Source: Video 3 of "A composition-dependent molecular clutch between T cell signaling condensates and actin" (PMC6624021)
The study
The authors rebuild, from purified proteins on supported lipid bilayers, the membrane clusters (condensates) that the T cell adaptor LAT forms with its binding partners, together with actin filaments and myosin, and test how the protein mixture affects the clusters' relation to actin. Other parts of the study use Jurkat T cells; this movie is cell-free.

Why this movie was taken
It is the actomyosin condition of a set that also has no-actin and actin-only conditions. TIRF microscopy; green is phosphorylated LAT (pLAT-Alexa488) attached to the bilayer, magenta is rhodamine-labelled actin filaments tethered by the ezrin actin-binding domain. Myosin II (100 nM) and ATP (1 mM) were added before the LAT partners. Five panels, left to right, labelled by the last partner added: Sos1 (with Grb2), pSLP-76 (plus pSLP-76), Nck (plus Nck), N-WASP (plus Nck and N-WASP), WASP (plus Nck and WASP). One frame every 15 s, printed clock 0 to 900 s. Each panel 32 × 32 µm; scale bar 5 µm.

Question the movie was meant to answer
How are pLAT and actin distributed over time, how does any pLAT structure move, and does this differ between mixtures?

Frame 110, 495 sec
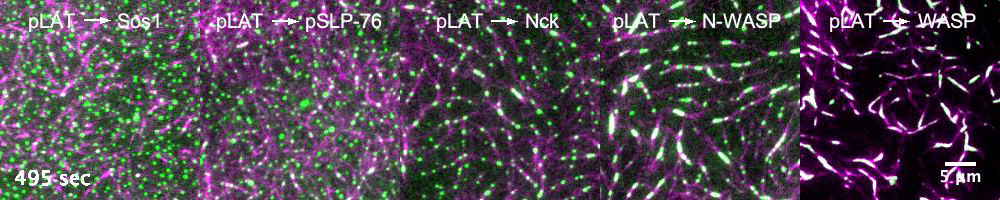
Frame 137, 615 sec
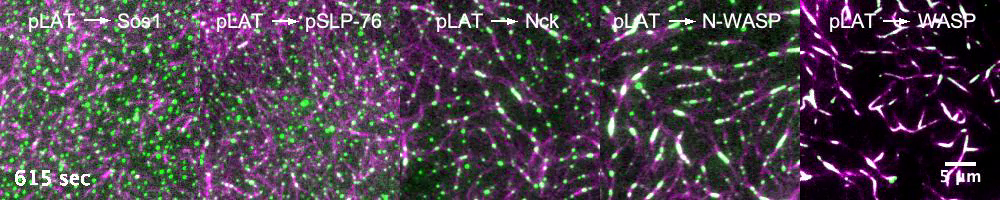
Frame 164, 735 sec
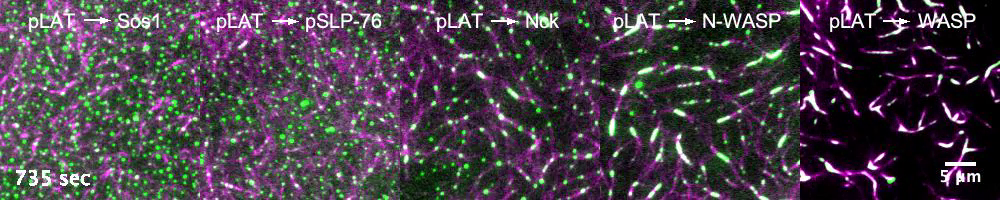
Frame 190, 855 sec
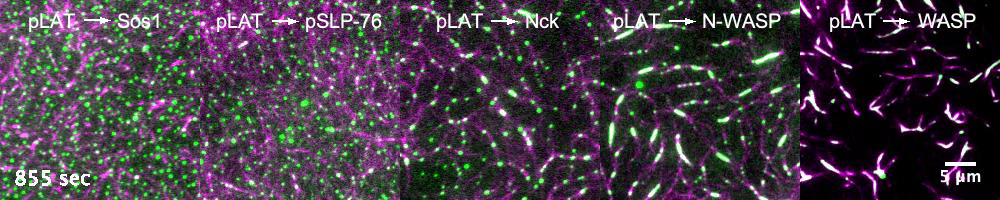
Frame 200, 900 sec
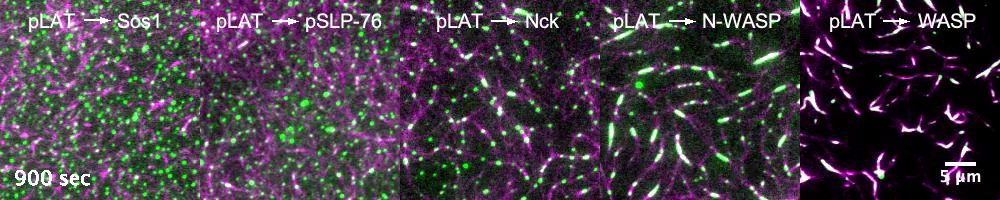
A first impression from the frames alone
One LAT rod retracts to a compact bead, re-spreads along its line, then beads up again. Seen: the rod is a thin line of roughly 2 µm until about 480 s. It is short and thick at 495-510 s and stays compact to about 555 s. It lengthens and thins again along the same axis from about 585 to 660 s, and by about 690-855 s it is a beaded line. Notes describe the retraction but not the recovery. Inference: when tension or filament contact is lost, surface tension draws the fluid condensate in; it then wets the same or a re-extended filament and breaks into beads, a possible wetting-dewetting-rewetting cycle in one condensate. If so, LAT clusters could report local filament state reversibly rather than only coarsening. Alternatively the filament itself coiled and unfolded, or the rod tilted out of the evanescent field.

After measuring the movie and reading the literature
LAT-actin rod snaps, shrinks, then lengthens again
In a cell-free actin-myosin mixture, one thin rod of T cell signalling protein and actin shrank within about 30 seconds to roughly a third of its length as actin at one end vanished, stayed compact for over a minute, and then lengthened from its other end; this was seen once.

The first reader saw one LAT rod in the WASP panel shrink to a bead, spread again and bead again. The first two steps are real, in one rod. It is about 3.0 um long at 465-480 s, 1.5 um at 495 s and 1.1 um from 510 to 570 s, while its width rises from about 0.47 to 0.62 um. It then lengthens to 1.8 um at 660 s and 2.0 um at 735 s and thins. It can be followed in each 15 s image. Drift is at most 0.3 pixel, sharpness is flat, and neighbouring spots do not follow the same course. The last step is weaker: two faint spots separate from about 735-750 s while pLAT signal falls, so it is fading as much as beading.

The cause needs correcting. Before the change the rod's right end meets a crossing filament. In the interval in which it shrinks, actin on that side drops (141 to 64 at 495 s, 19 by 540 s), and what remains moves about 1 um to the left. Liquid did not simply draw off a filament that stayed in place; coat and bundle appear to have collapsed together after an attachment was lost. The later growth does not re-cover the old path. The right end stays put while the left end advances about 0.5 um toward the V.

What drives the growth is untested. An outside pull, re-sliding filaments, slow unbending in a viscous coat, or spreading onto a faint actin strand on the left could each do it. Two results speak against a simple pull: the rod end moves before the V edge does, and actin measured with its faint tails does not lengthen after 555 s, although its bright core does.

Displayed pLAT rises by about a quarter on compaction, opposite to focus loss and about what black-level clipping would give. Conservation is plausible, not proved.

A search that recovers this rod as its strongest case found 23 abrupt shortenings with myosin and 4 without, but many are merging beads or threshold effects. Re-lengthening followed 3 of 23 and 1 of 4, so no myosin dependence is shown; one N-WASP rod is a partial repeat. Areas viewed in the contraction movies show one-way collapse.

The source passages and figures opened describe wetting and elongation and warn of photo-damage, but no such length cycle. Anillin-crosslinked actin bundles already shorten by cohesion and lengthen under load, and condensate capillary forces are known. This is a clear single event of a known kind; it does not show a wetting cycle.

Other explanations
1. Wetting-dewetting-rewetting. On the SAME unchanged filament path (first reader): against, right-hand actin is lost and the vacated path is not re-covered; 0.05. Modified, fresh spreading onto a faint actin strand on the left: for, the faint strand is there at 555-600 s and actin's outer length stays flat; against, the bright actin core extends with the LAT; 0.2.
2. Actin coiled or buckled in the droplet and later unbent by its own stiffness. For: actin compacts too, right end steady. Against: passive recovery should be quick and not wait about 100 s unless the coat is very viscous (inference). 0.25.
3. Tilt out of the TIRF field or defocus. Against: the compact state is brighter and wider in both channels; neighbours and sharpness unchanged. 0.04.
4. A different rod moved in. Against: followed in each 15 s frame; a swap within one interval cannot be strictly excluded. 0.04.
5. Light-induced severing as the trigger. The paper warns of photo-damage in its contraction assay; does not explain re-lengthening. 0.3 as trigger, compatible with the best explanation.
6. Display clipping alone. It distorts flux and the faint ends, but half-maximum ends move too. 0.02.

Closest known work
Nearest opened: PMC8319318, anillin and actin bundles (passages read). Same: a non-motor crosslinker shortens bundles by raising overlap, load lengthens them, and force falls back when load is reduced ('highlighting the reversibility'). Differs: anillin, optical trap, no LAT condensate or membrane. What is left as new: one such shorten-then-lengthen course in a LAT-WASP condensate on a bilayer, cause untested.
PMC6624021 (source, passages read): same rods and wetting; no length cycle found.
PMC13308056, capillary bundling of microtubules (passages read): condensate interfacial forces on filaments; no snap and re-lengthening in passages read.
PMC13039813, actin in deformable VASP droplets (passages read): surface tension against filament bending, non-monotonic aspect ratio in simulation; growing filaments, no lost tether.
PMC11648614, N-WASP prewetting on bilayers (passages read): actin limits condensate size; no rod cycle.
PMC9120485, tactoid relaxation (not opened, abstract only): elongated filament droplets relax exponentially; different polymers.

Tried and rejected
A first automatic search with a high threshold missed the target at 495 s and was discarded. The second recovers it as the strongest hit (510 s, 2.94 to 1.10, later 1.89 um): collapses 5/9/9 (Nck/N-WASP/WASP, Video 3) versus 1/0/3 (Video 2), on 1353/1897/2663 versus 631/1900/1268 rod-frames. By eye many hits are bead merging, splitting or threshold changes, so counts are a rough guide and the myosin comparison is only suggestive. Re-lengthening (3 of 23 versus 1 of 4) gives no support for myosin dependence. A strict pLAT conservation claim was dropped because of black-level clipping. A pull by the V was tested by timing and left open; 'the whole actin bundle re-lengthens' was narrowed to its bright core.

